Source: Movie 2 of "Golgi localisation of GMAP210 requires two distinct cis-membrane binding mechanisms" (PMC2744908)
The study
GMAP210 is a long coiled-coil protein associated with the Golgi apparatus. The authors express fluorescently tagged pieces of it in cultured human RPE1 cells (non-transformed retinal pigment epithelium) to ask how each piece associates with membranes.

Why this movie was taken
It follows the C-terminal domain alone (amino acids 1778–1979) fused to GFP (GFP-Cter, green) in a living transfected cell given Brefeldin A (BFA), a drug that inhibits Arf-specific guanine nucleotide exchange factors and so prevents GTP loading of Arf1. Green shows where the fusion protein is; there is no second marker. Single panel, opening with a text title card. BFA was added to 2.5 µg/ml at 5.0 s; images were taken every 0.2 s. A clock in seconds is printed at lower right (last frame 73.0 sec), and '+BFA' appears at upper right in the last frame. Live imaging was by fluorescence microscopy with a 63× objective at 37°C. No scale bar is visible in the frames supplied.

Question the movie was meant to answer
Does the distribution of GFP-Cter in the cell change after BFA is added, and if so where and how fast?

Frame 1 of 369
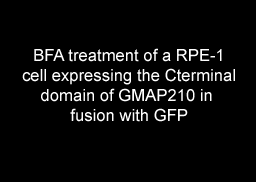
The system is the Golgi of a living RPE1 cell and the proteins that cycle on and off its membranes. From other work, Arf1 is loaded with GTP by exchange factors such as GBF1, which exposes its myristoylated amphipathic helix and anchors it in the Golgi membrane. There it recruits coats and tethers until GTPase-activating proteins trigger hydrolysis and Arf1-GDP lets go. GMAP210 is a long coiled-coil Golgi protein. Its C-terminal region includes a GRAB domain, related to GRIP domains and reported to bind Arf1-GTP, whereas a curvature-sensing ALPS motif lies at the opposite, N-terminal end and is absent from this construct.

GFP-Cter therefore tests what the C-terminal end can do alone. BFA blocks new Arf1-GTP formation while hydrolysis continues, so a domain held by Arf1-GTP should disperse into the cytosol within seconds to a minute or so. A domain anchored independently of Arf1 should stay, at least until the Golgi itself tubulates and merges with the ER, usually over minutes. The centrosome is another possible site, since GMAP210's C-terminus has been linked to it.

No cell is visible yet: this frame is only the title card, so the starting distribution of GFP-Cter remains unknown.

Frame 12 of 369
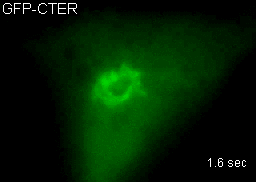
Before BFA arrives, the C-terminal domain alone is enough to target GFP to what is almost certainly the Golgi ribbon: a compact, lobed ring in the cell interior, with a few denser patches and short projections. The ring probably wraps around the centrosome, where microtubules gather Golgi stacks, but no bright dot stands out in its hollow, so GFP-Cter is not obviously concentrated on the centrosome itself.

A second pool fills the rest of the cell diffusely. It is probably soluble protein, brighter where the cell is thicker, suggesting that Golgi binding sites are limited or the binding is reversible. Ring and diffuse pool hold steady from 0.2 to 1.6 s. This fits a balance in which Arf1-GTP is continually renewed and GFP-Cter binds and releases at equal rates, but a stably anchored pool would look the same. Only the response to BFA, due at 5.0 s, can begin to separate them.

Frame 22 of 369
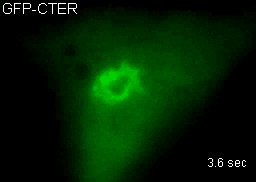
The Golgi still holds its GFP-Cter at 3.6 s, with BFA not yet added, and the balance between bound and diffuse protein shows no convincing change. The ribbon keeps its closed ring, its dense patches and its short projections, and no GFP-Cter visibly spreads from it into the cytoplasm. The slightly tighter ring at the end appears together with small shifts across the whole cell, so it probably reflects focus or image refresh rather than new recruitment.

This steadiness gives a useful baseline: over about two seconds, neither bleaching nor spontaneous release noticeably drains the Golgi pool, so a sustained loss after 5.0 s would stand out. It does not mean individual molecules stay put, because rapid exchange at equal rates would leave the ring just as bright.

Two rounded areas beside the Golgi contain less GFP-Cter, and are clearer now; they may be vacuoles or large endosomes that exclude the soluble protein, but without a second marker their identity is open.

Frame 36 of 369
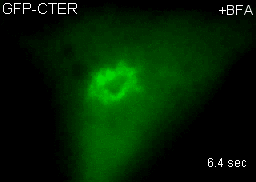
BFA has now been in the medium for 1.4 s, and the Golgi has not yet visibly released its GFP-Cter: the ribbon keeps its closed ring and dense patches, and the diffuse pool shows no clear gain. The ring shifts slightly together with neighbouring cell features, but this movement had already begun before the drug at 5.0 s, so it is a drift of the whole cell or stage that handling may have increased, and not a response of the Golgi to BFA. The slightly altered outline of the patches may come from focus.

This early persistence does not argue against Arf1. The drug must first mix, cross the plasma membrane and reach the exchange factors, where, from other work, it traps Arf1-GDP on the catalytic Sec7 domain in an inactive complex (PMC5879097). Even then, Arf1 already loaded with GTP stays on the membrane until a GTPase-activating protein triggers hydrolysis; photobleaching studies put Arf1's turnover on the Golgi at roughly tens of seconds. An Arf1-dependent pool and an independently anchored one would therefore still look alike.

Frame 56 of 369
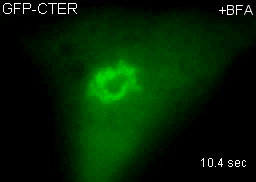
The Golgi still holds most of its GFP-Cter 5.4 s after BFA was added, with no clear net release. The ribbon remains a closed ring around its hollow, the densest patches stay in place, and the surrounding cytoplasm gains no obvious signal. The patches look a little smoother and the two vacuole-like areas fainter, but both probably reflect a slight focus change or image processing.

This persistence argues against an immediate response in which BFA acts at once and GFP-Cter leaves within a second or two. It does not exclude Arf1 dependence: if the drug needs a few seconds to take effect and bound Arf1-GTP then decays over tens of seconds, the loss so far would be only a small fraction, hard to see by eye.

The ribbon's short projections have not lengthened into tubules, so the Golgi shows no sign yet of the slower BFA-induced reorganisation. Any early loss of GFP-Cter from this intact ring could therefore be read as protein release rather than Golgi collapse.

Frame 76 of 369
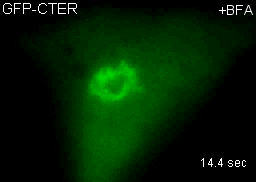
The Golgi still retains nearly all of its GFP-Cter 9.4 s after BFA addition. The ribbon is about 4% dimmer than 4 s earlier, but the main cytoplasm dims by about 3% as well, and the densest patches fade no faster than the rest of the ring. A fall shared by bound and soluble protein points to bleaching or focus more than to dissociation, so release has at most barely begun.

Immediate, complete block of Arf1 loading followed by very rapid loss is now less likely. A lag in drug action, a slow decay of bound Arf1-GTP, or an Arf1-independent anchor all remain possible. If a few molecules have already dropped off, they would be diluted too quickly in the large cytoplasm to be noticed.

The Golgi itself stays a closed ring. One projection looks narrower but has not grown into a tubule, so the membrane has not visibly begun to reorganise.

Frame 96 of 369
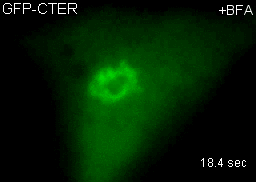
The Golgi now begins to lose GFP-Cter relative to the cytoplasm: by 13.4 s after BFA, the ribbon has dimmed by about 4% in 4 s while the main cytoplasm has dimmed by less than 2%, and the dense patches on the side next to the vacuole-like areas fade most. Bleaching alone is a poor fit, because it should lower both pools alike. This is the first point at which bound protein clearly falls faster than soluble protein, although the change is still small and a slight focus shift may add to it.

The likely process is that BFA has cut off Arf1 reloading while hydrolysis continues, so GFP-Cter molecules that dissociate find fewer sites to rebind. A partial, gradual loss fits a bound pool decaying over tens of seconds; an Arf1-independent anchor for some of the protein remains possible.

The ribbon is still a closed ring with short projections and no growing tubules, so GFP-Cter appears to be leaving before the Golgi visibly reorganises.

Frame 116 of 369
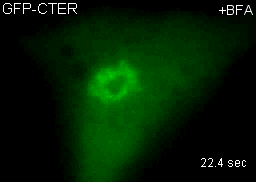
The Golgi is now shedding GFP-Cter faster, 17.4 s after BFA: in 4 s the ribbon dims by about 6% and the main cytoplasm by only about 1%, so roughly a tenth of the ribbon's excess over the cytoplasm has gone in this interval. The brightest patches fade most, but the loss reaches the whole ring, as expected if Arf1-GTP sites are disappearing across the membrane and not from one region.

The fall of bound protein relative to soluble protein is what dissociation predicts and uniform bleaching does not. The diffuse pool does not brighten; its slight dimming probably reflects bleaching, which would mask a small gain of released protein.

The ring, its hollow and its projections keep their shape, with no tubules. The Golgi's architecture is therefore outlasting the onset of BFA action, and most of the GFP-Cter is still bound, whether through remaining Arf1-GTP or another anchor.

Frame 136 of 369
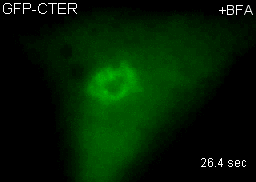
The Golgi is still releasing GFP-Cter, now 21.4 s after BFA, and the pace has increased slightly. In these 4 s the ribbon dims by about 7%, most in its densest patches and along the thick side nearest the vacuole-like areas, while the main cytoplasm dims by less than 2%. The ribbon's excess over the cytoplasm is now about two thirds of its early level. That falling ratio of bound to soluble protein favours net dissociation over bleaching. The vacuole-like areas sharpen again, so focus may account for some change in texture, though not for a decline repeated in every interval.

The decline is gradual, without a sudden drop, as expected if each remaining Arf1-GTP hydrolyses independently and is not replaced. The cell is therefore in the middle of the loss; how much of the remaining pool is anchored independently of Arf1 cannot yet be told.

The ring, hollow and projections persist without tubules, so GFP-Cter is still leaving an intact-looking Golgi.

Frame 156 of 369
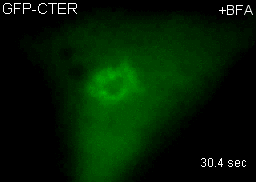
The Golgi keeps losing GFP-Cter quickly, and by 25.4 s after BFA the ribbon's excess over the cytoplasm is down to about half its early level. The loss has not levelled off, which argues against the remaining pool having already reached an Arf1-independent plateau. The ribbon is dimmer all round, with the largest fall in the upper part next to the vacuole-like areas, where most protein was bound at the start. The ring is therefore becoming more even, apart from a few small patches that still stand out.

The cytoplasm dims by only about 1% and the hollow looks slightly less dark against the ring. This lower contrast fits bound protein joining the soluble pool, although out-of-focus light could also affect the hollow. The surviving patches may be places with more stacked membrane, or where Arf1-GTP lasts longer; this movie cannot separate the two.

The upper projection fades without lengthening, and the ring stays closed. Dissociation of GFP-Cter, probably as Arf1-GTP runs down, therefore still precedes any visible Golgi tubulation.

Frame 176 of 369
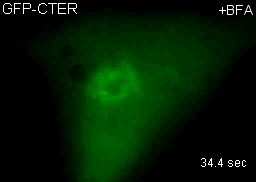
The Golgi continues to lose GFP-Cter, and by 29.4 s after BFA less than half of the ribbon's early excess over the cytoplasm remains. The ring dims by about 5% in these 4 s while the main cytoplasm dims by about 1%, so the fall is again mainly release and not bleaching. The step and blurring of the projection at about 33.4 s come with a video refresh, no larger in its effect on ring brightness than the ones before, so they show loss built up over the preceding seconds and need no jump in focus.

The rate of loss is now lower than in the previous interval, as expected if Arf1-GTP sites decay roughly exponentially and fewer occupied sites are left.

The ribbon remains a closed ring above the cytoplasmic level without tubules. A small patch on its lower inner edge now stands out as the surrounding ring fades, so some GFP-Cter is held there longer, through residual Arf1-GTP or another anchor.

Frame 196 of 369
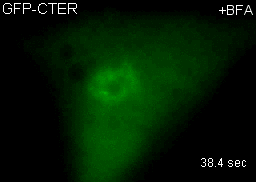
The Golgi retains a visible GFP-Cter pool 33.4 s after BFA but is still releasing it: the ribbon dims by about 5% in these 4 s against less than 2% for the main cytoplasm, leaving roughly two fifths of its early excess. The loss is spread around the ring. The upper projection narrows abruptly at about 37.4 s, but this coincides with a video refresh and does not time any event in the Golgi.

The amount lost per second is smaller than it was around the time the pool was half gone, as expected if Arf1-GTP decays exponentially, since fewer occupied sites remain to be lost each second. A small Arf1-independent pool, or incomplete inhibition of the exchange factors, would also slow the loss. The patch on the lower edge persists with undiminished contrast, so binding is still uneven.

The ring and its hollow keep their form and no tubule extends, so the loss of GFP-Cter still cannot be attributed to visible Golgi breakdown.

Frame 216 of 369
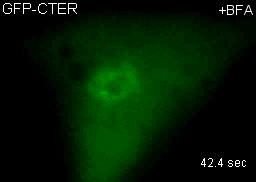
The Golgi keeps a reduced GFP-Cter pool 37.4 s after BFA, with little further release over these 4 s. The upper part of the ribbon is slightly fainter and less patchy, while the patch on its lower edge persists. Part of this softening arrives between 41.0 and 41.4 s, when small dark spots in the cytoplasm and the thin cell margin also change, so a focus or image-refresh change probably contributes.

The cytoplasm does not brighten, and its margin, if anything, looks a little dimmer. Any protein released now is therefore too little to detect there, or is offset by bleaching or focus.

The slow change fits the tail of Arf1-GTP decay, but a remaining anchored fraction or incomplete exchange-factor inhibition fits equally well. Continued fading of the lower patch would favour decay; stable retention would favour the alternatives. The closed ring still extends no tubules, so the Golgi's overall form is outlasting much of its GFP-Cter.

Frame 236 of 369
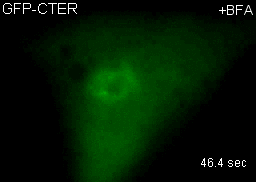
The Golgi is probably still losing GFP-Cter slowly 41.4 s after BFA. The ribbon is about 3% fainter, slightly more than the 2% fall in the main cytoplasm, so bound protein still drops relative to soluble protein but only a little. The fall is clearest in the upper part of the ring; the lower patch keeps its contrast and remains the strongest site.

Most of the visible change appears at about 45.4 s, with one of the video refreshes that come every 2 s, so it shows loss accumulated over the preceding seconds and not a sudden event.

The continued small decline favours Arf1-GTP running down without replacement over a fully stable anchor for the whole ring, though bleaching now makes up more than half of the dimming and the lower patch could still hold a resistant fraction. The ring stays closed without tubules, so GFP-Cter loss still precedes visible Golgi disassembly.

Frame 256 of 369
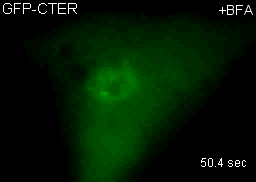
The Golgi's GFP-Cter pool is becoming more uneven 45.4 s after BFA: the ribbon loses a little more signal, while the patch on its lower edge keeps its contrast and now stands out as a small, compact site. The ring as a whole dims by about 4% and blends further into the cytoplasm, which shows no gain and itself dims by about 2%, probably through bleaching.

The visible step at about 49.4 s is a video refresh, so the true loss was probably gradual.

Continued fading of the ribbon relative to the cytoplasm fits Arf1-GTP running down without replacement. The persistent patch did not follow it over this interval, which favours a slower-releasing fraction there, perhaps from denser membrane, longer-lived Arf1-GTP or a second anchor. The ring and hollow remain and no tubule extends, so the Golgi still has not visibly disassembled.

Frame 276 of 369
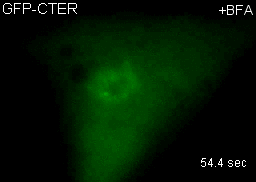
The Golgi sheds a little more GFP-Cter by 49.4 s after BFA: the ribbon dims by about 4% and the main cytoplasm by about 2%, so the bound pool still falls slightly faster than the soluble one. The patch on the lower edge does not take part. Its outline changes briefly from a short streak to a rounder spot at the end of the interval, but its brightness above the surrounding ring does not fall, so that change of shape is probably a display effect and not emptying.

A site that keeps its contrast while the ring around it fades is unlikely to be only a thicker piece of the same exchanging pool, which should empty in proportion. Longer-lived Arf1-GTP, a second anchor, or a small clump of the expressed protein would fit. Because the patch borders the hollow, centrosome-bound protein is also conceivable, but there is no marker to test it. The ring stays closed and its upper projection does not lengthen, so the Golgi still shows no tubulation.

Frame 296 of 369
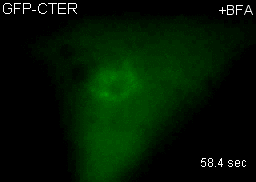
The Golgi still holds a residual pool of GFP-Cter 53.4 s after BFA, and any net release over these 4 s is too small to establish. The ribbon and the main cytoplasm each dim by about 4%, and the thin margins dim as well. A fall shared by bound and soluble protein points to bleaching, focus or display rather than dissociation, which should lower the ring relative to its surroundings.

The patch on the lower edge is again a short streak with about the same contrast, so it is still the most persistent site.

Loss therefore appears to have slowed. That fits the tail of Arf1-GTP decay, but also incomplete exchange-factor inhibition or a minor Arf1-independent anchor. The ring, hollow and upper projection persist without tubules, so the Golgi has still not visibly reorganised.

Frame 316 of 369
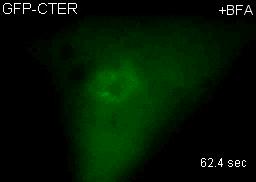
The Golgi has probably released a little more GFP-Cter by 57.4 s after BFA, but most of the dimming is now shared with the rest of the cell. The ribbon falls by about 5% and the main cytoplasm by about 3%, so the bound fraction drops only slightly relative to the soluble one. The clearest loss is in the upper part of the ring beside the vacuole-like areas, which now partly merges with the soluble pool; the lower rim changes least.

The steady fall of the cytoplasm, more than half that of the ring, is probably bleaching. The remaining difference fits residual Arf1-GTP hydrolysing without replacement about a minute into treatment, though it is near the limit of what can be distinguished.

The lower patch persists as a short streak with unchanged contrast, so that site empties more slowly or not at all. The hollow and a faint upper projection remain without tubules, though fading GFP-Cter now makes it a poorer guide to Golgi shape.

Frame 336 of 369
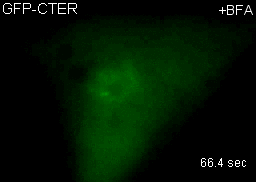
The Golgi loses at most a little more GFP-Cter by 61.4 s after BFA, and much of the ribbon is now only slightly brighter than the surrounding cytoplasm. The ring dims by about 4% in these 4 s, but the main cytoplasm dims by about 3% and the thin margins by more, so bleaching explains most of the change. Bound protein falls only marginally relative to soluble protein.

Roughly a fifth of the ribbon's early excess is left. This slow ending fits a run-down of the last Arf1-GTP without replacement, but incomplete exchange-factor inhibition or a minor independent anchor would look the same. The lower patch persists as a short, compact streak while the ring around it fades, so a slower-releasing or independently anchored fraction there remains likely. The faint upper projection has not lengthened, and no GFP-Cter-labelled tubules are visible.

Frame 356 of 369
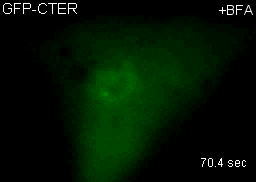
The Golgi still holds a small pool of GFP-Cter 65.4 s after BFA, with no clear further net release over these 4 s. The ribbon remains slightly brighter than the cytoplasm around a visible hollow, and its lower rim is still faintly traceable. Ribbon and main cytoplasm each dim by 3–4%, which fits bleaching rather than dissociation.

The lower patch contracts from a streak to a spot at a video refresh near 69.4 s, but its contrast against the ring does not fall. It did this earlier and then recovered, so it is not good evidence that this site is emptying.

Over the whole minute, about four fifths of the ribbon's excess over the cytoplasm has gone, as expected if Arf1-GTP supports much of the binding. The remainder could be the slow tail of Arf1-GTP decay, incomplete inhibition or another anchor. No GFP-Cter-labelled tubules have appeared.

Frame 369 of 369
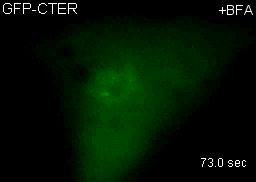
The Golgi ends the movie, 68.0 s after BFA, with a small residual pool of GFP-Cter and no clear further release over these 2.6 s. The lower patch is a streak again and small patches reappear in the upper lobe at about 71.4 s. This coincides with a video refresh, so it is a display change and not rebinding. The patch has not emptied; its elongated form may suit a piece of Golgi membrane better than a centrosomal dot, but the detail is too coarse to decide.

Over the whole movie, GFP-Cter goes from a bright ribbon to one only slightly above the cytoplasm, keeping about a fifth of its early excess, with the first convincing loss about 10–15 s after BFA and no labelled tubules. This fits Arf1-GTP supporting much of the binding, with released protein diluted in the cytosol. The remainder may be slow decay, incomplete inhibition or another anchor. Without an untreated control or Golgi marker, the contribution of bleaching and hidden membrane changes cannot be fully separated.

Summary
GMAP210's C-terminal domain is enough to place GFP on what is almost certainly the Golgi ribbon, with a second pool diffuse in the cell. From other work, its GRAB domain binds membrane-bound Arf1-GTP (PMC4961469). BFA stops Arf1 reloading while hydrolysis continues, so Arf1-held protein should fall off.

Before BFA (0.2–5.0 s) the ratio of ribbon to cytoplasm is steady, and it is still unchanged at 14.4 s. Bound protein first falls clearly faster than soluble protein about 10–15 s after addition. The loss is fastest between roughly 19 and 29 s on the clock, and the ribbon's excess over the cytoplasm is halved by about 31 s, some 26 s after BFA. It then decays with a time constant near 19 s toward a residue of about a fifth at 73.0 s.

The cytoplasm dims by nearly a third over the movie, probably mostly by bleaching, and after about 54 s most of the ribbon's dimming is shared with it. The ring falls much further overall, so net dissociation remains the best reading. No labelled tubules appear, so release seems to precede Golgi breakdown.

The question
Yes: GFP-Cter's distribution changes after BFA. It goes from a Golgi-concentrated pool plus diffuse protein to a mostly diffuse pattern, with more than half of the Golgi excess gone within about 30 s of addition and a residue at 68 s. Frames 76, 176, 276 and 369 show this, and the kymograph shows the lag and decline.

The movie answers clearly that Golgi enrichment is lost, and how fast. "Where to" is answered indirectly: the cytosol never brightens, but during the rapid release (about 17–35 s) the main cytoplasm dims only about half as fast as before or after, while the whole cell's signal keeps falling steadily. That is what protein passing from Golgi to cytosol under constant bleaching would give, though focus changes limit the confidence. Arf1 dependence is supported, not proved, without an untreated control, an Arf1 reporter or a Golgi marker.

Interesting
1. A small streak on the ring's inner lower edge outlasts the ribbon. From about 29 s to the end its contrast against its surroundings hardly changes, while the ring loses almost two thirds of the excess it still had. It could be a subdomain with longer-lived Arf1-GTP, a second anchor, centrosome-associated protein or a clump of expressed protein. Its persistence is fairly certain, its identity unknown. Co-image cis- and trans-Golgi markers and pericentrin, and repeat with a GRAB-mutant construct.

2. GFP-Cter stays bound for roughly 10 s before clear loss. The lag could be drug entry, or GRAB domains shielding Arf1-GTP from GTPase-activating proteins. I am moderately sure of the lag, but its cause is a guess. Image Arf1 and GFP-Cter together at several expression levels, and compare with photobleaching recovery.

3. Much GFP-Cter is diffuse before BFA, and no nuclear void is evident. Golgi sites may be limiting or binding weak, and some protein may enter the nucleus. The diffuse pool is certain; nuclear entry is a low-confidence guess. Use confocal sections with a DNA dye, and titrate expression or Arf1.

